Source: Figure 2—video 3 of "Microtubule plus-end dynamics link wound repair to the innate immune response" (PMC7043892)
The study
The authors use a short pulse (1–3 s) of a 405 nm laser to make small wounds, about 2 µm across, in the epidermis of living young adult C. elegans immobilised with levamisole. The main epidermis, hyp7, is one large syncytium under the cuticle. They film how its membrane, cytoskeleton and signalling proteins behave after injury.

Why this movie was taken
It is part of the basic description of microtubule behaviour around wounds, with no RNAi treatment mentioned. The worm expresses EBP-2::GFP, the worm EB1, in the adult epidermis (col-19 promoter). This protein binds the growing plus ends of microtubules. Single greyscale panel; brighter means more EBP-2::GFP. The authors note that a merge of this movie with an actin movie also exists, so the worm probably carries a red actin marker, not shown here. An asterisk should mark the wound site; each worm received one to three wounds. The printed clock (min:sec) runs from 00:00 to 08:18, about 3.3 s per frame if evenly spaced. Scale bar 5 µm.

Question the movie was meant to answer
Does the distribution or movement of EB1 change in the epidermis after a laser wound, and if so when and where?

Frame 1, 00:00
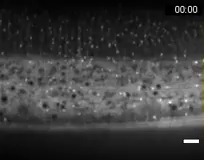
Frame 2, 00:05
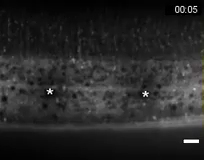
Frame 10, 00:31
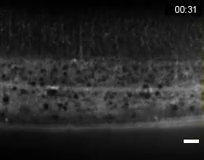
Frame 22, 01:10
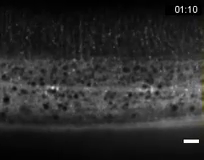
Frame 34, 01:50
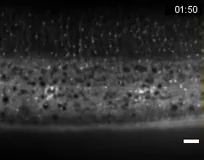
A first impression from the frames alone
Field-wide loss and near-arrest of EBP-2 comets after wounding, probably spreading outward, with recovery in about 1.5 min. Seen: by 00:05 most bright puncta near both wounds are gone, while some lateral ones roughly 15 µm away survive and fade by 00:15. Spots over the muscle stay faint and hardly move until about 00:45, then regain contrast by about 01:30 and move at normal speed by about 02:00. The near-first, far-later order suggests a spreading signal, but only a few surviving puncta support it. Knowledge: epidermal wounding raises calcium, and bound EB1 exchanges within seconds, so bleaching alone should not keep tips dark for a minute. Inference: a calcium-linked signal may briefly stop polymerisation or strip EB1 across the syncytium, which would free tubulin and EBP-2 before wound recruitment. Weakness: a single baseline time, possible slight defocus and general dimming.

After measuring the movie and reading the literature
Microtubule tips dim and stall after wounding
In one of two wounded worms that could be measured, the markers of growing microtubule tips stopped moving and dimmed across the whole visible skin within about 15 seconds, then recovered about 80 seconds after wounding; the other worm showed no such stop.

Two limits come first. The arrest is seen in one of two wounded worms that could be scored, and the control that would separate wounding from the 405 nm light itself does not exist in this material.

The skin of an adult worm is one huge shared cell threaded with microtubules, and EBP-2::GFP marks their growing tips as moving dots. In this worm, which received two wounds, the dots stop and dim across the field within about 15 s. Bright moving dots over muscle fall from 58 to 1–3 and are back at about 80–120 s. Without any subtraction, the brightest class falls from 50 to 6 and returns to 52, while faint dots largely remain, so tips dim and stall rather than all vanish. Two thirds of the brightest dots are still in place 15 s later during the stall, against about a quarter before and a tenth to a quarter afterwards. Kymographs agree.

Bleaching is real and deepest at the wounds, but it would not hold dots in place, and muscle brightness stays flat while the dots recover. The field drifts by about 0.6 µm and the actin channel loses a little sharpness early on, so a small focal change is possible; it does not reverse when the dots return. There is only one frame before wounding.

The proposed outward spread fails: survival and restart are not ordered by distance. A front as fast as the calcium rise in Fig. 1B would be missed at this frame rate. Calcium is untested.

Video 5, another wound in the same strain, speaks against a general response: its dots are neither fewer nor more static in the first minute. Degrading the present movie to similar sampling and noise leaves the arrest obvious, so the negative carries weight, though the optics differ. Video 6 could not be scored. Fig. 2C looks partly depleted at 15 s, by eye only. Laser power differed between microscopes, so dose could explain the disagreement.

The passages read in the source paper report mild slowing near the wound and recruitment within two minutes, and its opened figures plot no comet number against time after wounding. Chuang et al. note anaesthetic and stress sensitivity of these dynamics. Seven searches found no report of a reversible field-wide stall.

I conclude that the stall is probably real in this worm, that its cause is open, and that it should not yet be called a property of epidermal wounds.

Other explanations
1. Direct effect of 405 nm light (photodamage, or oxidants from illuminated GFP), about 40%. For: green signal falls field-wide, most at the wounds (ratio about 0.4, against 0.75–0.88 over muscle); the three laser systems deliver 7.3, 1–2 and 3 mW; video 5, which looks like the point-scanning confocal (inferred), shows no arrest. Against: arrest is as complete 24–35 µm away as nearby. Not testable here.
2. Bleaching only, about 7%. Real (wound areas refill about two-fold by f46), and it may explain part of the dimming; it does not explain spots staying in place or recovery at flat muscle brightness.
3. Defocus or a small shift, about 12%. For: sideways drift reaching about 1.9 px (0.6 µm) by f10 and a mild fall in actin sharpness; green muscle pattern correlation f1–f2 is only 0.47; actin muscle contrast p99 falls 30.7 to 22.2 by f9. Against: neither actin sharpness nor position clearly returns when comets do.
4. Display or compression, about 6%. The separately encoded merge agrees but shares raw data.
5. General slowing of all motion: compatible with the leading reading. Lateral actin spots also change little at first (0.95–0.96, then about 0.86, then 0.95); muscle actin spots show no clear trend in video 1.
6. Levamisole inhibits EBP-2 dynamics but is constant, so it cannot time an arrest and recovery.
The percentages overlap and cover cause as well as artefact.

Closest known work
Nearest: PMC7043892 (source, opened in passages). Same wounds and marker; reports mild slowing near the wound and recruitment. Left as new: a transient stall and dimming across the field with recovery near 80 s, in 1 worm.
PMC5053806 (Chuang et al. 2016, opened in passages): same EBP-2 reporter, 0.22–0.30 µm/s unwounded; several anaesthetics inhibit EBP-2 dynamics, and GFP::DAPK-1 dynamics are blocked at once by physical stress. A precedent for stress-sensitive epidermal dynamics; no reversible wound-triggered comet stall in the passages read.
PMC3629559 (abstract only): laser wounding triggers a calcium flash in fly epidermis; no microtubule readout in the text shown. PMC7226253 (abstract only): calcium-dependent repair in Dictyostelium; no comet readout in the text shown.
Seven searches (28–30, 33–35, 39) of titles and abstracts found no report of this event, which does not prove absence.

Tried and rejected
Outward spread and ordered restart: not supported at 5 s sampling; a calcium-speed front could not be resolved.
Repeat in video 5: came out against. Raw puncta above 14: 44 before; 52, 58, 51, 56 at 0:15–1:00; then 38, 39, 41. Share in place after 15 s: 0.23 before; 0.37, 0.30, 0.23, 0.23 in the first minute; 0.10–0.40 later. Median-subtracted counts agree (63; 48, 77, 58, 65). Frame 1 has a different noise texture.
Sensitivity check: this movie degraded to 15 s and added noise still shows the arrest (26, 1, 0, 0, 2, 2, 22...). It used a wider optical field and a different pixel scale from video 5.
Video 6: counts 35, 40, 32, 29, 37, 34, 31, 39; no clear dip, low contrast, wound time not established. Loading it whole failed.
Bleaching only and defocus only: unlikely, not excluded.
Complete loss of spots: rejected; faint spots above 4 stay at 66–81 of 87 up to f22.

